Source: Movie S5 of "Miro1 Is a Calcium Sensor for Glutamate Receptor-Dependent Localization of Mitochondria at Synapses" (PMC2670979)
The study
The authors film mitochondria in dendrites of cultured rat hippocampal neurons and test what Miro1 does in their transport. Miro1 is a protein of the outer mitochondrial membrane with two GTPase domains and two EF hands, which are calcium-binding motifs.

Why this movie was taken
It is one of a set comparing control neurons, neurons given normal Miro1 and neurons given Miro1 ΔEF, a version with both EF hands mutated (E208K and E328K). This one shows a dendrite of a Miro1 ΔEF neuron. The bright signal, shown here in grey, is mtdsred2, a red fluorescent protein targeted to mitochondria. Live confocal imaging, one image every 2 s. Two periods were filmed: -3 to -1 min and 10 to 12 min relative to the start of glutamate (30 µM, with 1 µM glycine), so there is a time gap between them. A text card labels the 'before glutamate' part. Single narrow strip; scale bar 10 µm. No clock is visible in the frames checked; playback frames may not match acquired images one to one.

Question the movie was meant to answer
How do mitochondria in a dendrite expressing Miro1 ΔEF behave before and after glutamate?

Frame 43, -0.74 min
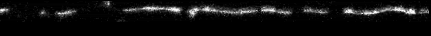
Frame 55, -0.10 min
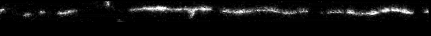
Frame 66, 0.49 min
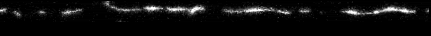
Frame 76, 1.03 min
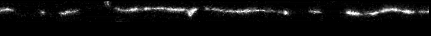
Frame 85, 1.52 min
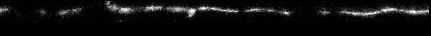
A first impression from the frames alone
Mitochondria-free stretches recur at the same dendritic addresses before and after glutamate despite continuous traffic. If the three apparent branch points are aligned (displacement about 43-46 µm), the main empty stretches of the baseline overlap the main empty stretches of the glutamate period. Mitochondria cross them quickly and tips push into them, yet the stretches largely stay open or reopen. With mobile mitochondria and about 10 unfilmed minutes, random positions should have blurred this pattern. Inference: some stretches may be poor parking sites, for example with few tethers, little ER contact or little ATP demand, and this layout does not need Miro1 EF-hand calcium binding. Against a strict rule, a rod sat in part of the middle stretch until about 6.7 min, and the outer stretch was narrowed at about 9.3 min and reopened farther along.

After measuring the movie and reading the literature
Mitochondria-poor zones partly recur; only one gap returns
In one filmed dendrite the regions poor in mitochondria before glutamate loosely matched the poor regions about eleven minutes later, but only one of the three named gaps really returned to the same place, so the film shows a coarse, slowly changing layout and does not establish fixed empty addresses.

The question is whether the stretches of dendrite without mitochondria are fixed places on the shaft, or only the changing spaces between slow mitochondria.

First, what failed. Only one of the three named gaps returns, in one dendrite. Gaps picked by a fixed rule recur in one of five cases from baseline (p=0.034 before correction) and one of three from glutamate (p=0.006); both are the same stretch, between oblique site and hook. The near-end gap moves its edges, and the outer gap is 67-93% full in its inner half for much of glutamate. The other movies could not be registered. Sites for parking, ER contact, ATP demand and independence from EF-hand calcium binding were not testable here.

What holds is the registration. Four side features shift by 54-60 pixels, about 43 µm, and stay still within each period. A dendrite fill would be needed to prove they are branch points.

On that registration, average occupancy before and during glutamate correlates at about 0.5; shifted profiles reach this about 2% of the time. Profiles from the other two cells never did. Against this, other lags fit as well or slightly better, separate parts of the strip are mostly not significant, and with the three sparse regions removed the correlation is -0.05. So there is a coarse match with few independent segments.

The one recurring gap is worth seeing. It is almost empty in baseline, about 85% filled when glutamate filming begins, then empties to near zero and begins to refill. A runner crosses it in baseline at half the usual brightness, so a focus contribution is not wholly excluded.

The simplest account is incomplete turnover. The paper counts 46% of ΔEF mitochondria as moving, so about half can bound sparse zones for many minutes. A fixed preference is possible: correlations across the unfilmed gap do not decline steadily with separation, although within each period they do. One cell cannot decide.

The source prints this dendrite in Figure 3E-F' without comment on gaps. Supplementary Figure 6A-B also appears by eye to keep an empty stretch in neurons without added Miro1. The nearest known result is dendritic mitochondrial compartments stable for 60-120 min, for which lasting gaps are the expected counterpart. What is left as new is one refilled and reopened gap. Hour-long imaging with a dendrite fill, in several ΔEF and control cells, would settle it.

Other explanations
(1) Fixed local preference (poor parking sites, the reader's view). FOR: the oblique-hook gap filled to 0.85 and reopened to 0.00; no steady decline across the unfilmed gap. AGAINST: this is 1 gap of 3; the near-end gap shifts and the outer gap fills. No marker for shaft, ER or synapses, one ΔEF cell, endogenous Miro1 not removed: 'does not need EF-hand calcium binding' is untested. Probability 0.17.
(2) Chance overlap with gaps chosen after seeing the data. FOR: about 25 effective segments, p about 0.02, most regional and single-gap tests not significant, a wrong lag reaching 0.53. AGAINST: the offset comes from landmarks, not occupancy, and the cross-cell comparison never reached r (those comparisons overlap heavily). Probability 0.17.
(3) Optical or straightening artefact. FOR: in baseline the shaft rises to the strip edge near the hook, and the one baseline runner in the oblique-hook gap peaks at about 270, half the median of occupied pixels, 560; speed could also dim it. My first tracking of that runner failed because it jumped to the flanks. AGAINST: the runner is well above the empty floor (median 51), all rows were used, and in glutamate the gap lies mid-strip and entering mitochondria reach about 400. Probability 0.06.

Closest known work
Nearest: PMC10766606 (opened, passages): dendritic mitochondria in cultured neurons form compartments of about 30 µm stable for 60-120 min, tethered to cytoskeleton and dependent on VAP. Same: a layout lasting tens of minutes, which implies lasting spaces between compartments. Differs: no Miro1 ΔEF or highly mobile population, and the passages read measure compartments, not gaps. Left as new: a single gap filled and reopened in one ΔEF dendrite.
PMC4749546 (opened, passages): retinal ganglion cell dendritic mitochondria reach stable positions at synapses and branch points. Differs: intact retina, motion ceases with maturity.
PMC11893792 (opened, passages): rhotekin2 tethers mitochondria at dendritic branch induction sites. Same: branch-related placement. Differs: nascent branches, minutes.
PMC8260276 (opened, passages): C. elegans neurite mitochondria keep positions for hours; new ones are added between distant neighbours. Differs: long gaps get filled.

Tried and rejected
Row window 4-19 missed the shaft near the hook; redone with rows 1-21, similar result. Landmark brightness as the driver: masked, r=0.48-0.55. Smooth end-to-end gradient as sole cause: high-pass leaves r=0.32-0.43, p=0.027-0.043. Path-shape registration: too weak. Repeated frames: none within periods. Shift 54-58 px: Spearman 0.56-0.57. Control and WT registration: failed. The claim that the pattern decorrelates to zero within the glutamate period: withdrawn, too few pairs. A per-gap recurrence test: failed for 2 of the 3 named gaps.

